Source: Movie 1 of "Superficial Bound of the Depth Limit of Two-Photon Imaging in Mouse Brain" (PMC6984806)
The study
The authors image neurons through a cranial window over the visual cortex of transgenic mice, alternating two-photon (920 nm) and three-photon (1300 nm) excitation line by line (0.5 ms apart), and compare the images and activity traces obtained with each at different depths.

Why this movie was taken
It gives example matched movie pairs from a Slc17a7-Cre;Ai162 mouse, in which excitatory neurons throughout the cortical layers express the calcium sensor GCaMP6s (brighter when calcium rises). Layout: top row two-photon (2P), bottom row three-photon (3P); columns are 250, 450 and 650 µm below the pia. Printed illumination powers, left to right: 17, 48, 150 mW (2P) and 9, 17, 45 mW (3P). Each movie is scaled differently for display, so absolute brightness cannot be compared between panels. Fluorescence is in gray; the red overlay is not explained in the paper. Acquired at 8 Hz, played at 20 Hz; no clock or scale bar. Whether visual stimuli (drifting gratings, used in the study) were shown during this clip is not stated.

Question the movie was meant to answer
How do the cells and fluorescence changes seen with two-photon and three-photon excitation compare at each depth?

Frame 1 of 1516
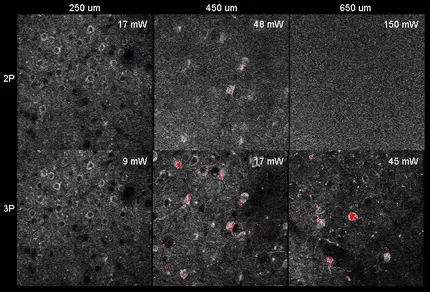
The system is a living mouse visual cortex, in which excitatory neurons carry the calcium sensor GCaMP6s. When such a neuron spikes, voltage-gated channels admit calcium, which binds the sensor and brightens it; in other work a GCaMP6s transient outlasts the spikes by a second or more. The three depths probably sample layer 2/3, around layer 4 to upper 5, and deep layer 5. The experiment asks whether two- and three-photon excitation report the same cells and calcium changes at each depth.

At 250 µm both methods find the same somata as rings, because the sensor fills the cytoplasm but is largely kept out of the nucleus. The haze between them is neuropil, the mesh of labelled dendrites and axons; small dark gaps are probably unlabelled cells, and the largest are probably vessels. At 450 µm, three-photon resolves somata, thin processes and dark gaps, whereas two-photon shows mainly the brightest cells through background. At 650 µm, only three-photon reveals neurons, beside a dark, elongated, probable vessel; the two-photon noise reflects lost contrast, not silent tissue.

A few deeper somata are bright throughout, perhaps from high calcium, but strong expression or nuclear filling could look alike. One frame cannot establish activity, and the overlay is unexplained.

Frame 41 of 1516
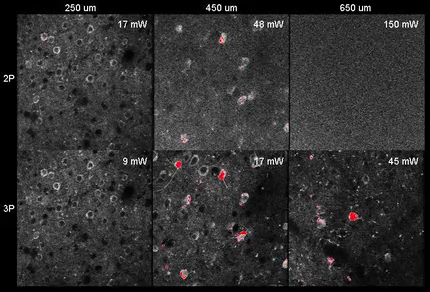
Individual layer 4/upper 5 neurons at 450 µm are raising calcium at different times, about 5 s in all if each movie frame is one acquisition. A neuron cut off by the lower corner of the field (the corner neuron) brightens first, within 2 s, and then fades; the bottom soma follows. Across the lower dark gap, one soma dims while its elongated partner brightens, and under a second later a soma beside the upper dark gap lights up with its processes. Steady rings nearby argue against focus drift, so spiking probably opened calcium channels in these cells. The slow fading fits calcium clearance and GCaMP6s unbinding. The upper neuron, whose soma was already among the brightest pixels, shows a thin process by the end, perhaps as spikes spread into its dendrites.

Two- and three-photon excitation report the same risers, though two-photon shows them weakly over background. At 250 µm, one soma brightens briefly in both. At 650 µm, only three-photon shows a soma fading while another stays bright, which favours strong expression or sustained high calcium over a single transient. The overlay tracks brightness, so it probably marks the brightest pixels.

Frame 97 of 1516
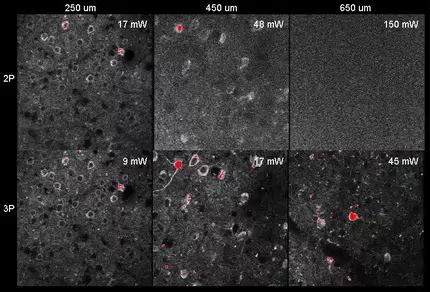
Calcium rises move to a new set of neurons over about 7 s. At 450 µm, the cells that fired in the first seconds fade. About 1 s in, a round ring cell saturates with long processes. It lies across the upper dark gap from the soma that has just fired, and it then decays over several seconds, as expected when spike-driven calcium is cleared and GCaMP6s unbinds. Two-photon shows the same ring. A neighbour of the elongated lower-gap soma brightens more obviously in two-photon.

By the end, the upper neuron lights up its dendrites again, more strongly than before, and its two-photon signal rises sharply. Those processes had dimmed in between, so this is probably a second burst, which display saturation hides in the three-photon soma.

At 250 µm, both methods catch two neighbours beside the dark vessel rising together. One fades while the other remains bright, and a third neuron rises last. Shared input or coupling could explain the pair, but one coincidence shows neither. At 650 µm, the bright soma seen only with three-photon looks unchanged, though saturation could hide transients there too.

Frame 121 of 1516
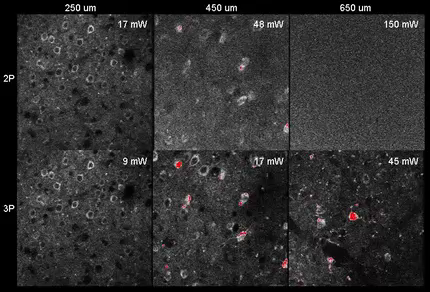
Layer 4/upper 5 neurons hand activity to yet another set of cells over about 3 s. At 450 µm, the upper neuron's dendrites fall by half within about a second, whereas its two-photon soma takes between two and three. The high surface-to-volume ratio of thin processes probably speeds calcium extrusion; in layer 5 cells of mouse visual cortex, GCaMP6s transients are also faster in dendrites than in the soma (PMC6974354).

The corner neuron rises within about half a second, probably firing again, then declines much more slowly, the asymmetry expected of fast calcium entry and slow GCaMP6s recovery. A small body beside a larger soma and another beside the left-hand soma brighten at almost the same moment, and the elongated soma beside the lower dark gap rises last, with its processes. Both methods report these events, but only three-photon resolves the processes.

At 250 µm, the neuron beside the vessel and an upper neuron fade in both methods. At 650 µm, the bright three-photon soma stays steady. Fainter rings sharpen at several depths at once, which is video encoding rather than activity.

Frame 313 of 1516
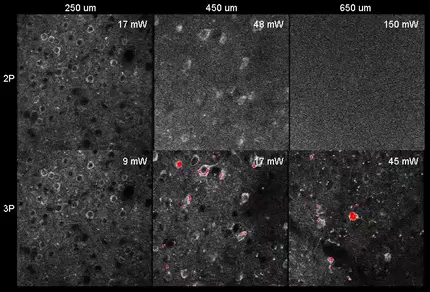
Individual layer 4/upper 5 neurons fire repeatedly over about 24 s, so activity returns to familiar cells as well as moving to new ones. At 450 µm, the corner neuron recovers to baseline, and a small soma in the lower field then saturates for a few seconds in both methods. The elongated soma beside the lower dark gap dims, then brightens, partly recovers and peaks again about 4 s later before fading, which suggests two separate bursts. The upper neuron also re-lights its dendrites, supporting the earlier idea that saturation hides its somatic transients.

By the end, the round ring beside the upper dark gap brightens with its proximal processes. Its nucleus stays dark, so this is cytoplasmic GCaMP6s reporting calcium. Two-photon barely showed this cell at rest but now reveals it, probably because calcium lifts its signal above the background. Two-photon at this depth therefore favours active cells. A cell flanking the lower pair brightens almost only in two-photon, perhaps because it lies outside the three-photon focus.

At 250 µm, at least four neurons rise in turn, some of them twice, and both methods follow each one. At 650 µm, the bright three-photon soma stays steady, and two-photon shows no cell that stands out.

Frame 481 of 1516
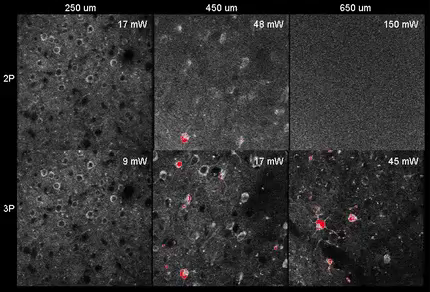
Deep tissue moves under the imaging plane during these 21 s, and one layer 5 neuron then fires. At 650 µm, from about 9 s in, the whole field slides by about a quarter of a soma width and stays displaced. Over the same 2–3 s the soma that had looked constantly bright drops out of saturation, its neighbour and a body at the vessel edge brighten, and a faint upper cell appears. The plane has probably shifted in depth as well, so these opposite changes need not be calcium. About 8 s later, with the field still, the neighbour brightens strongly within roughly a second and its dendrites stand out, which does fit a burst of spikes. Two-photon shows none of this.

At 450 µm, which stays in place, the round ring beside the upper dark gap fades first as a second bottom soma flares in both methods. The bottom soma brightens weakly, recovers, then rises strongly, probably because more spikes admitted more calcium. The left-hand soma flares and the corner neuron fires between those rises, while the upper neuron's dendrites light up early and its soma finally dims.

At 250 µm, three or four neurons brighten briefly in turn, matched by both methods.

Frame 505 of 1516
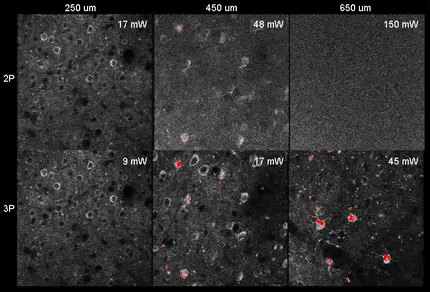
Activity in deep layer 5 passes to a third neuron over about 3 s. At 650 µm, a soma beyond the vessel, dim just before, starts to brighten about 1.5 s in and saturates within roughly another second, with a thin process emerging beside it. So fast a rise fits a burst of spikes opening calcium channels. The neuron with the prominent dendrites fades over the last second, its processes dimming too, as calcium is probably cleared. The soma that left saturation when the plane shifted regains some brightness while the field stays in place, so its calcium probably does fluctuate. Two-photon misses all three changes.

At 450 µm, the bottom soma declines gradually in both methods, while the second bottom soma rises briefly and fades, more obviously in two-photon. The upper soma stays saturated in three-photon, but its two-photon signal climbs at the end, so it has probably fired again.

At 250 µm, a neuron near the vessel brightens again in both methods.

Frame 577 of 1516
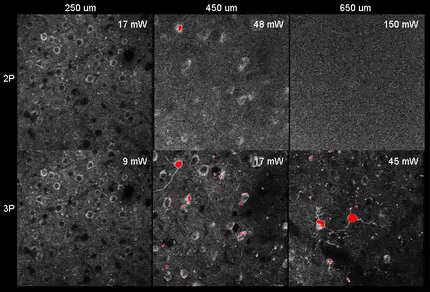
Layer 5 neurons on both sides of the vessel trade activity over about 9 s. At 650 µm, the soma beyond the vessel loses its saturation within about 3 s and returns to a dim ring, completing a single transient. About 5.5 s in, the soma above the vessel saturates fully within a second and its dendrites light up; it then stays high, probably through renewed spiking. Its neighbour follows about 2 s later, saturating with its own dendrites before easing. The imaging plane runs parallel to the pia, so these long in-plane processes are probably basal dendrites. Two-photon again shows none of this.

At 450 µm, the upper neuron dims first, then climbs for several seconds while a long dendrite emerges. Its two-photon soma finally saturates too, confirming a rise that three-photon clipping partly hides. The bottom soma decays to a ring in both methods. The left-hand soma and the round ring beside the upper gap brighten together, and the elongated soma beside the lower dark gap follows weakly.

At 250 µm, a lower ring brightens and fades, then an upper neuron rises modestly, matched by both methods.

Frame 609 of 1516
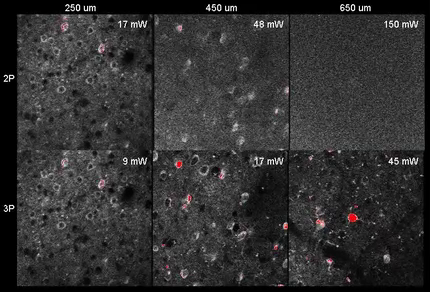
Several layer 4/upper 5 neurons raise calcium nearly together over this roughly 4 s interval, rather than taking turns. At 450 µm, a neuron at the field edge near the lower dark gap (the edge neuron, distinct from the corner neuron), a small body below it, the second bottom soma and a soma above that one all start within about half a second; a small soma in the lower field follows within a second. Most then fade more slowly. Shared input could do this, but so could chance among many active cells. The soma above the second bottom soma brightens almost only in two-photon, consistent with its lying outside the three-photon focus. The upper neuron loses its long dendrite first while its two-photon soma declines gradually, again hinting at faster clearance in thin processes.

At 650 µm, the soma above the vessel stays saturated while its dendrites dim, and its neighbour loses much of its saturation. Two-photon misses both.

At 250 µm, one soma brightens and fades. Two others then light up about a second apart as the neuropil brightens, matched by both methods. The tissue also begins to shift, so a body movement may have accompanied this activity, or moved some cells into focus.

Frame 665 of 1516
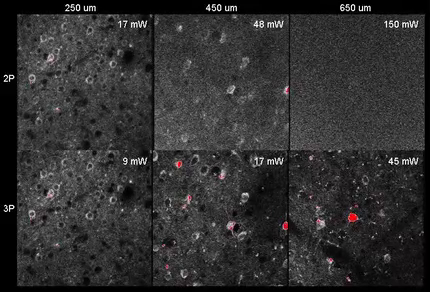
Layer 4/upper 5 neurons let the near-shared calcium rise decay over several seconds, then two of them fire together. At 450 µm, the edge neuron and the lower somata fade toward dim rings, as expected while calcium is cleared and GCaMP6s unbinds, and a small body near the edge has its own brief transient. In about the last second, the edge neuron saturates and a soma beside the lower dark gap brightens with nearby processes. Both methods catch these fast rises, but three-photon resolves the processes better. The upper soma slowly loses saturation, so its long burst is finally subsiding.

At 250 µm, a top neuron climbs for about 2 s and then decays, while a neuron beside the vessel and, later, two further somata brighten in turn. The tissue is displaced by about a fifth of a soma width throughout, and resting rings look different from before. A tiny spot that stays bright for several seconds in both methods may therefore be a process brought into the plane rather than an active dendrite.

At 650 µm, the soma above the vessel stays saturated, its neighbour dims, and a faint upper ring brightens modestly. Two-photon misses all of this.

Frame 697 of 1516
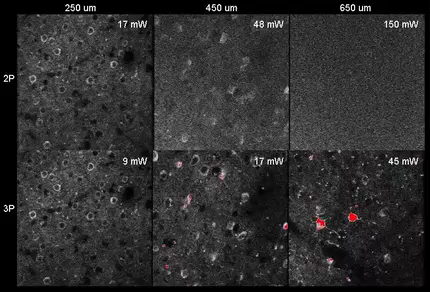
A deep layer 5 neuron fires another burst over about 4 s, while most of the layer 4/upper 5 cells active earlier recover. At 650 µm, the neighbour of the soma above the vessel goes from partly bright to saturated within roughly 1 s, and its proximal dendrites light up. The soma above the vessel and the vessel edge stay steady, so spike-driven calcium entry is likelier than a focus change. Two-photon misses it.

At 450 µm, a small soma in the lower field climbs over about 1.5 s, holds briefly, then fades. Both methods follow this single transient, two-photon losing the cell again as it decays. The edge neuron, the upper soma and the soma beside the lower dark gap all dim, probably through calcium clearance.

At 250 µm, an upper soma fades, brightens again for about a second, then fades with the tiny spot, while a lateral soma stays bright for about 3 s. Rings briefly weaken and return while a dark streak comes and goes in both methods, so tissue movement through the focal plane probably explains some of that change.

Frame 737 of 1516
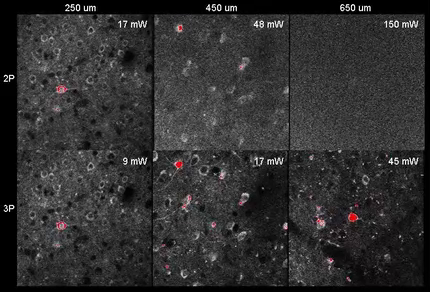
A layer 4/upper 5 neuron fires a strong burst over about 5 s, and a shallower neuron follows with its own. At 450 µm, the upper neuron saturates within about 1.6 s, and its long dendrite lights up with it. The soma stays saturated while the dendrite dims by the end, again consistent with faster clearance in thin processes. Two-photon catches the somatic rise but not the dendrite. The small body beside a larger soma and the one beside the left-hand soma brighten within the same second, in both methods, then slowly fade. These three cells may share an input, though a single coincidence cannot show it.

At 250 µm, a ring-shaped soma brightens modestly, dims, then saturates in under 1 s. A small spot below it begins to brighten slightly earlier, so it may belong to another cell. The tissue shifts again as this happens, but both methods match and the soma had stayed dim during an equally large shift earlier, so most of its rise is probably calcium.

At 650 µm, the neighbour loses saturation and its dendrites, probably as calcium is cleared, unseen by two-photon. An upper ring sharpens as the soma beyond the vessel blurs, so a slight focus shift may contribute.

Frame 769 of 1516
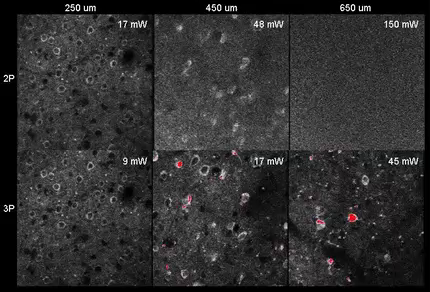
The shallower neuron at 250 µm completes its calcium transient over about 4 s. Its ring-shaped soma stays bright for roughly the first 0.6 s, then declines toward baseline in both methods, as expected when calcium is cleared and GCaMP6s slowly releases it. The small spot below it fades sooner, while the tissue slides back into place, so it is either a separate cell or a thin process, or it has left the plane.

At 450 µm, the upper neuron loses its long dendrite within about 2 s. Its two-photon soma also falls steadily, while the three-photon soma stays saturated until near the end, so clipping again hides the start of its decay. The edge neuron dims too. About 1.5 s in, a process at the top edge lights up in both methods, and two lower somata brighten mainly in two-photon, perhaps because they lie outside the three-photon focus.

At 650 µm, the upper ring rises well above its surroundings, with parts saturating, then drops over the last second. The soma above the vessel loses part of its saturation and its neighbour changes at that same moment, as the field slips slightly, so a plane shift probably explains at least part of these end changes. Two-photon shows no cell that stands out there.

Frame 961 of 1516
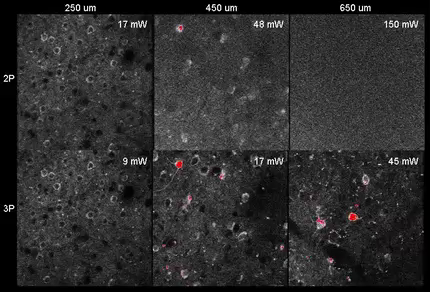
Two layer 4/upper 5 neurons fire together in the strongest bursts yet seen at 450 µm, then others follow singly over about 24 s. In the first second, a soma beside the lower dark gap and the second bottom soma saturate almost simultaneously, and branching dendrites light up around both, as expected if spikes spread back into them. Two-photon reports both and, for once, shows short stretches of their processes too. By about 4 s they are fading as the upper neuron and the bottom soma brighten; all have mostly faded by 6–7 s, as calcium is probably cleared. The edge neuron then has its own transient.

The upper neuron later fires again: its long dendrite re-lights in three separate episodes, and its two-photon soma re-brightens with them. The three-photon soma stays clipped throughout, so the dendrite and two-photon signal are better guides to its bursts.

At 650 µm, the neighbour of the persistently saturated soma stays dim, then brightens at the end with its processes standing out. The upper ring weakens and returns slowly, so focus movement may contribute there. Two-photon shows neither.

At 250 µm, a lower soma has two strong transients about 4 s apart in both methods.

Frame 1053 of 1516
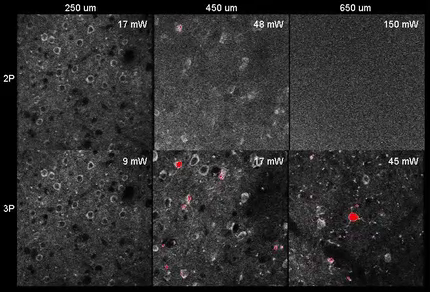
Deep layer 5 neurons fire in turn over about 11 s. At 650 µm, the neighbour of the soma above the vessel peaks about 1 s in, then loses saturation, as expected while calcium is cleared. The soma beyond the vessel then brightens briefly, and about 2 s later the persistently saturated soma lights up its dendrites. These dim within another 2 s while the soma stays clipped, so the dendrites probably mark a fresh burst. Two-photon shows nothing obvious by eye, although its signal at the saturated soma edges up with that burst.

At 450 µm, the bottom soma saturates within about 1 s and then decays in both methods. A soma in the upper corner rises alongside it and stays bright for several seconds, more strongly in three-photon. The upper neuron loses its long dendrite before its two-photon soma fades, again suggesting faster clearance in thin processes. The small body beside a larger soma has its own transient in both methods, while the cell next to the lower pair brightens more in two-photon, perhaps because it lies off the three-photon focus. Two small bodies near the edge neuron brighten last.

At 250 µm, only modest changes appear, matched by both methods.

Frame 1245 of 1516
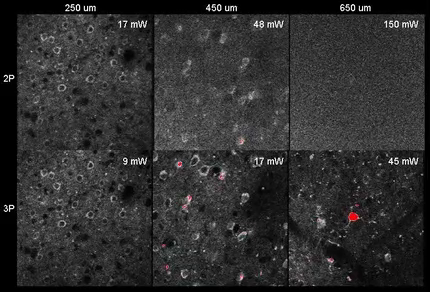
Layer 4/upper 5 neurons fire in overlapping, staggered episodes over about 24 s, mostly familiar cells recruited again. At 450 µm, the upper neuron dims, then re-brightens with its dendrite about 6 s in, as the edge neuron saturates and the small body beside a larger soma lights up. That larger soma, quiet until now, follows about 3 s later and stays bright for several seconds. Both methods catch these rises.

About 12 s in, a soma beside the lower dark gap saturates, and processes radiating from it light up together. Calcium has therefore probably risen in its dendrites as well as its soma, as expected if spikes spread back into them. Those processes fade within 4 s, and the soma is largely recovered by then. The neighbour of its elongated partner peaks before and again after this burst, more strongly in two-photon, as if slightly outside the three-photon focus. The second bottom soma lights up last, in both methods.

At 250 µm, one ring brightens in both methods. At 650 µm, the upper ring nearly disappears while the bright soma stays clipped; calcium decline or a focus shift could explain this. Two-photon shows neither.

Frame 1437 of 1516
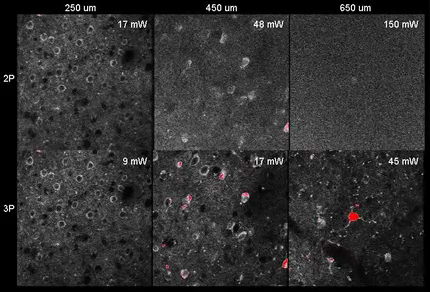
Layer 4/upper 5 neurons fire in a near-coincident pair and then one after another over about 24 s. At 450 µm, the second bottom soma peaks and fades while the upper neuron's dendrite flickers on. About 5–6 s in, the soma across the upper dark gap from the round ring and the elongated soma beside the lower gap both saturate with proximal processes; both had last been bright together at the start. They recover over several seconds. Shared input could explain the pairing, but so could chance. The upper neuron follows, its long dendrite lighting up with its soma; the bottom soma and a small body near the edge then fire together, and the corner neuron saturates last. Both methods report these somatic rises.

At 650 µm, the clipped soma's dendrites extend from about 8 s in and are brightest about 20 s in, suggesting repeated bursts. Two-photon now shows a faint spot exactly where that soma lies, with roughly double its earlier contrast. The neuron's calcium has therefore probably risen, a change that clipping hides in three-photon.

At 250 µm, the neuron beside the vessel and then at least three other somata brighten briefly, matched by both methods.

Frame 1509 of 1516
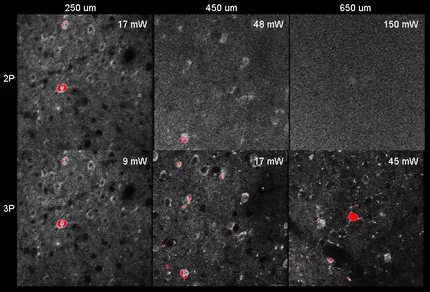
A layer 2/3 neuron at 250 µm fires a burst at least as strong as any seen at this depth, late in an interval of about 9 s. Its ring has one moderate transient about 3 s in, which decays to baseline over 3–4 s. It then saturates within about 1 s near the end and keeps climbing in both methods, with a short process visible, probably as repeated spikes add calcium faster than it is cleared. A top neuron joins within a second. Resting rings blur and the neuropil looks brighter at the end, so a focus shift probably contributes there, but hardly explains so large a somatic rise.

At 450 µm, the corner neuron decays within a few seconds and the upper neuron's two-photon signal stays low, while the bottom soma brightens only at the end, in both methods.

At 650 µm, the clipped soma's dendrites are bright for the first half of the interval, then dim. Two-photon's faint spot strengthens and weakens with them, which supports its being this neuron and suggests its calcium rises and falls behind the three-photon saturation.

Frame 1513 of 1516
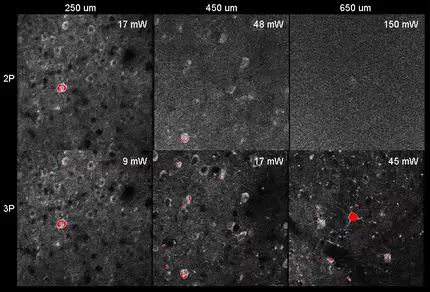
The layer 2/3 neurons at 250 µm have probably passed their calcium peak in this half-second. The top neuron drops out of the brightest pixels while still outlined as a bright ring, and the saturated ring of the strongly active cell thins slightly around a paler centre. Both methods show the same changes, so detector noise is an unlikely cause. GCaMP6s releases calcium over a second or more, and the top neuron has lost only about a quarter of its rise, enough to cross the display limit. A small focus shift could add to this, since nearby resting rings also change in sharpness.

At 450 µm, the bottom soma also eases slightly in both methods, suggesting that its late burst has stopped growing.

At 650 µm, the three-photon soma stays clipped with short processes visible, and two-photon keeps only the faint spot at its position. Half a second is too short to show recovery in any of these cells.

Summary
Excitatory neurons in mouse visual cortex report their activity through GCaMP6s. Spikes open calcium channels, the sensor binds calcium and brightens, and the signal fades over seconds as calcium is cleared and the sensor unbinds. If each movie frame is one acquisition, the clip lasts about 190 s.

Most somata stay as dim rings while a few fire in separate, repeated episodes. At 450 µm (probably layer 4/upper 5), more than twenty cells take turns, and the upper neuron fires in over a dozen bursts. Five cells rise nearly together at about 73 s, two give the strongest bursts at about 97 s, and another pair fires at about 161 s. At 650 µm (probably layer 5), one soma is bright almost throughout, its neighbour bursts several times with its dendrites, and a soma beyond the vessel bursts at about 62 s. At 250 µm (layer 2/3), many somata have brief transients, the strongest at about 78, 92 and 187–189 s. Tissue shifts occur at about 48 s at 650 µm and about 72–95 s at 250 µm but not together, so the depths are probably separate recordings and I do not compare their timing.

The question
The movie answers this clearly for which cells are seen, and well for the timing of fluorescence changes, although clipping hides true peaks. At 250 µm, both methods find the same rings, and each active soma's brightness follows nearly the same course in both (correlation 0.96–0.99; frames 665, 1513). At 450 µm, most somata still agree (median about 0.93; 481, 665, 1513), but three-photon also resolves resting rings and dendrites, while two-photon favours active cells over background and shows dendrites only faintly, in the strongest bursts (778). Two cells respond three to five times more in two-photon, probably from outside the three-photon focus. At 650 µm, three-photon reveals somata, dendrites and changing activity (481, 1053). Two-photon shows only one faint spot, at the brightest soma, detectable early only by averaging and visible by eye late (1383, 1513). In other work two-photon contrast at such depths is limited by out-of-focus background (PMC7028383), which fits this.

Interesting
1. One 650 µm soma stays saturated for most of the movie, and its dendrites brighten episodically. Its dip at about 48–68 s began exactly as the tissue slipped by a quarter of a soma width, so that dip is probably partly focus. Its two-photon signal, however, roughly triples between the early movie and about 183 s. I am confident that its fluorescence changes, but unsure whether it fires tonically, overexpresses GCaMP6s or is unhealthy. Unclipped traces, targeted electrical recording and a calcium-independent label would separate these.

2. Dendrites of the 450 µm upper neuron repeatedly dim before its soma. The dendrite usually halves within about 1–1.5 s of its peak, its two-photon soma often in 2–4.5 s. Thin processes may clear calcium faster because of their surface-to-volume ratio, and faster dendritic kinetics are known in layer 5 cells of this cortex (PMC6974354). Confidence is moderate, since a weak dendrite sinks into background sooner and the two signals come from different excitation. Unsaturated, fast volumetric imaging with evoked spikes would test it.

3. Five 450 µm neurons start to rise within about 0.8 s near 73 s. When each cell's events are shifted randomly in time, groups this large are not clearly rarer than expected, although pairs within half a second are about 1.6 times as common as chance. Weak shared input is possible; confidence is low, because onsets are blurred by smoothing and several time windows were tried. Stimulus and running records, a longer recording and a calcium-insensitive reference label would test it.

